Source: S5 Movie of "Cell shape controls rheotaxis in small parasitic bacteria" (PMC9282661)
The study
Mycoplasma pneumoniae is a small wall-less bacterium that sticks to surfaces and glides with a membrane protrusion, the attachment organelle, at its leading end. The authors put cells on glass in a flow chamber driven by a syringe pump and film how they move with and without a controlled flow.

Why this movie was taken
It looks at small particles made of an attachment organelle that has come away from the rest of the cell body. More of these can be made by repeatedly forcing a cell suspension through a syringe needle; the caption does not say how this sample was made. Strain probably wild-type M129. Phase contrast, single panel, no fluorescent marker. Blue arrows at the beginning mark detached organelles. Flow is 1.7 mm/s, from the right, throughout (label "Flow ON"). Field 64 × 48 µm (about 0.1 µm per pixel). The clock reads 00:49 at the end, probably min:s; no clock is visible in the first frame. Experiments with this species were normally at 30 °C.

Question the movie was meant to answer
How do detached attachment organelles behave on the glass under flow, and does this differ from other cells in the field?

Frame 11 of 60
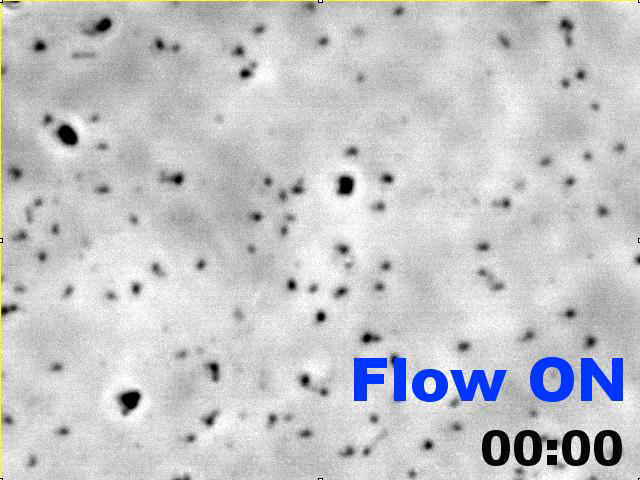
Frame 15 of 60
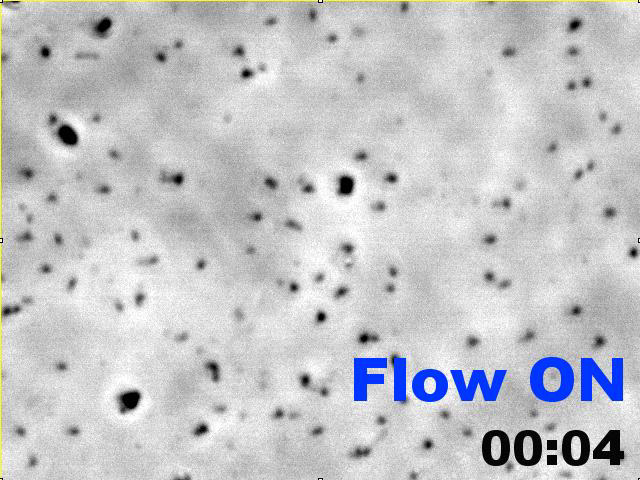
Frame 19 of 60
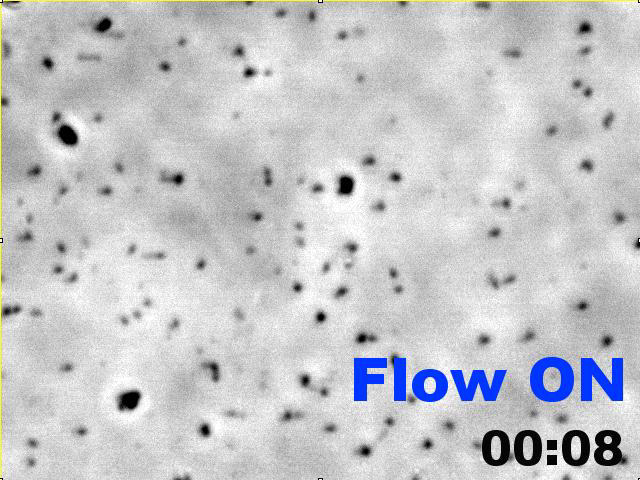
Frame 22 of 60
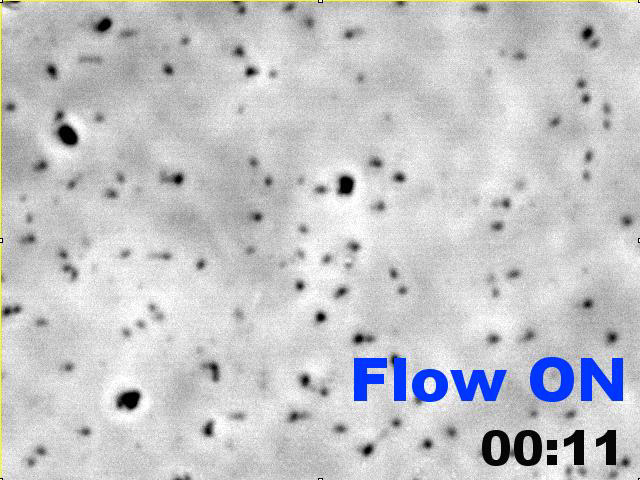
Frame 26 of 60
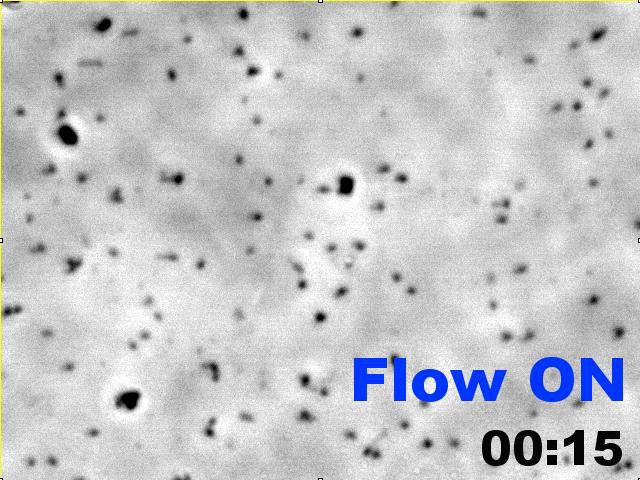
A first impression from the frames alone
Some whole cells hold a straight oblique heading about 40-45° off upstream for tens of seconds instead of turning to face the current. Seen: a dark cell covers several micrometres on a nearly straight line roughly 40° off upstream. A pale elongated cell does the same at about 45° for over 6 µm. Inference: a pure weathervane should keep turning them until they point upstream. The organelles in the same field turn intrinsically on rings of about 1 µm radius. A steady oblique heading could therefore be a balance in which drag torque on the body just cancels the organelle's built-in turn. Each cell's offset from upstream would then measure its own curvature and handedness, linking the circling organelles to the upstream bias. Weak steering with straight-gliding cells is the simpler alternative.

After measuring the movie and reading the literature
Circling side biases each cell's slant upstream
Many gliding Mycoplasma cells hold a steady slant to the current instead of heading straight into it, and in one movie 53 of 77 cells that clearly circled before the flow began (58 of 73 under a different selection: steady, upstream-going cells) slanted to the side they had been circling toward.

Whole Mycoplasma pneumoniae cells are said to act as weathervanes, turned by the current until they point upstream. What could not be tested comes first: no movie follows one cell at several flow speeds or after flow stops, and S5 has no flow-off period, so the two named cells' own curvature is unknown.

Both cells are real. The dark one covers 7.7 um at 39 degrees off upstream, the pale one 8.7 um at 42, nearly straight for 49 s without a trend to zero. They are ordinary members of a broad fan, SD 39 degrees.

S1 offers 30 s without flow, then 1.0 mm/s. Without flow each cell's left or right turning repeats (rho 0.80, n=176). Under flow, 58 of 73 steady upstream-going cells slant to the side they had been turning, rho 0.62. Without choosing steady cells it is 53 of 77: 33 of 43 clockwise, but 20 of 34 counter-clockwise, which alone is near chance. Permutation and neighbour controls hold, the no-flow placebo does not show the relation, and it weakens with time, rho 0.43 to 0.36. S3 repeats it, rho 0.45, 70% of 40. S2 and M. mobile do not reach significance overall. So the link rests on one strong movie and one moderate movie.

It is a bias of side, not a dose: all clockwise bins average about -23 degrees, and slow counter-clockwise cells hardly slant. The simple torque balance fails in amount. Steering after onset is about 7 degrees/s, yet of 56 cells circling above 10 degrees/s none kept over half its rate (34 steady, 22 not), and the weight of built-in turning fades from 0.96 to 0.03. The two S5 cells also slant opposite to the clockwise majority of circlers there (16 of 20).

Bodies may crab. With flow, path angles of 37 and 61 degrees (22 and 24 cells) go with axes of 15 and 39 after correction, and the two S5 cells agree (18 and 23 degrees). But stuck objects stretch along the flow too, the largest by more than I subtracted, and eight S5 cells on the other side do not crab. A hinged or bent cell is therefore inference.

The paper (text; Figs 1-5 all opened; supplementary figures unavailable) reports the switch from curved to straight and a zero mean, and plots the spread, without pairing the two states per cell. Sperm slanting upstream through shared chirality is the nearest precedent opened. New is the individual, two-sided version in a glider. The 2023 review remains unread.

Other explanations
1) Constant-torque balance as proposed: side prediction met, amount not. Fitted steering just after onset is 7.2 deg/s (95% 5.4-9.0), so faster circlers should keep circling; 0 of 56 above 10 deg/s kept over half their rate; and the weight of flow-off turning falls 0.96, 0.66, 0.22, 0.11, 0.03 instead of staying near 1. In S2 that weight is -0.01 (-0.40 to 0.27), k 6.8. Population k may be underestimated. About 25%.
2) Weak steering plus straight gliders with random headings: cannot explain 58 of 73 in S1 and fast circlers straightening, but cannot be excluded for the two S5 cells, and 15 of 73 S1 cells slant the opposite way. About 20%.
3) Very slow approach to upstream: for it, cells over 30 deg decline from 47 to 39 deg and rho weakens with time; against it, mean |offset| only falls 28 to 26. About 10%.
4) Artefact: drift negligible; a tilted flow gives one common offset, not two opposite ones; neighbours do not share offsets (rho -0.27). Automatic tracks only partly checked by eye. About 5-8% for the side link, about 35% for the body-axis result.
5) Blunt sheared cells in S5: possible for its scatter, but S1 scatters as widely.

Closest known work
Nearest opened: PMC4031982 (passages on chirality), human and bull sperm: shear torque turns cells upstream, beat chirality counteracts it, mean diagonal upstream path. Same principle. Left as new: a surface glider, each cell having its own left or right side, paired before and during flow, so the population mean stays near zero.
PMC9282661 (opened, source): same curved-to-straight switch and weathervane; no cell-by-cell pairing seen.
PMC12393216 (opened at keyword passages), Thermus: pilus-driven upstream motion, counts angles up to 60 deg as rheotaxis; no curvature link in those passages.
Not opened, openings only: PMC6668461, PMC9135748, PMC6787227. Nakane 2023 review 'Rheotaxis in Mycoplasma gliding' (cited in PMC12393216) was not found by my searches and is unread; it could contain this.

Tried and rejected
Graded dose: rejected. Mean offsets by flow-off turn rate: CW bins -24, -24, -23 deg regardless of rate; near-straight +11; CCW 1-5 +1, 5-10 +4, >10 +36. Late steady-state regressions of turn rate on heading give k near 0 and weight near 0 (1.4 and 0.08 from 34 s; -0.1 and 0.03 after 50 s): partly collinearity, but no direct sign of restoring either. Size: no effect on |offset| in S1 (rho -0.03), weak in S5 (rho -0.26, p=0.10). S5 body axes: noisy, mixed signs. M. mobile: no significant relation. Circlers in S5 were mostly CW on screen (16 of 20 listed), whereas both named cells slant to the CCW side; if they follow the rule they belong to the minority. First stuck-object control failed (NaN), repeated in a check. Handedness is as seen on screen; image mirroring unknown.

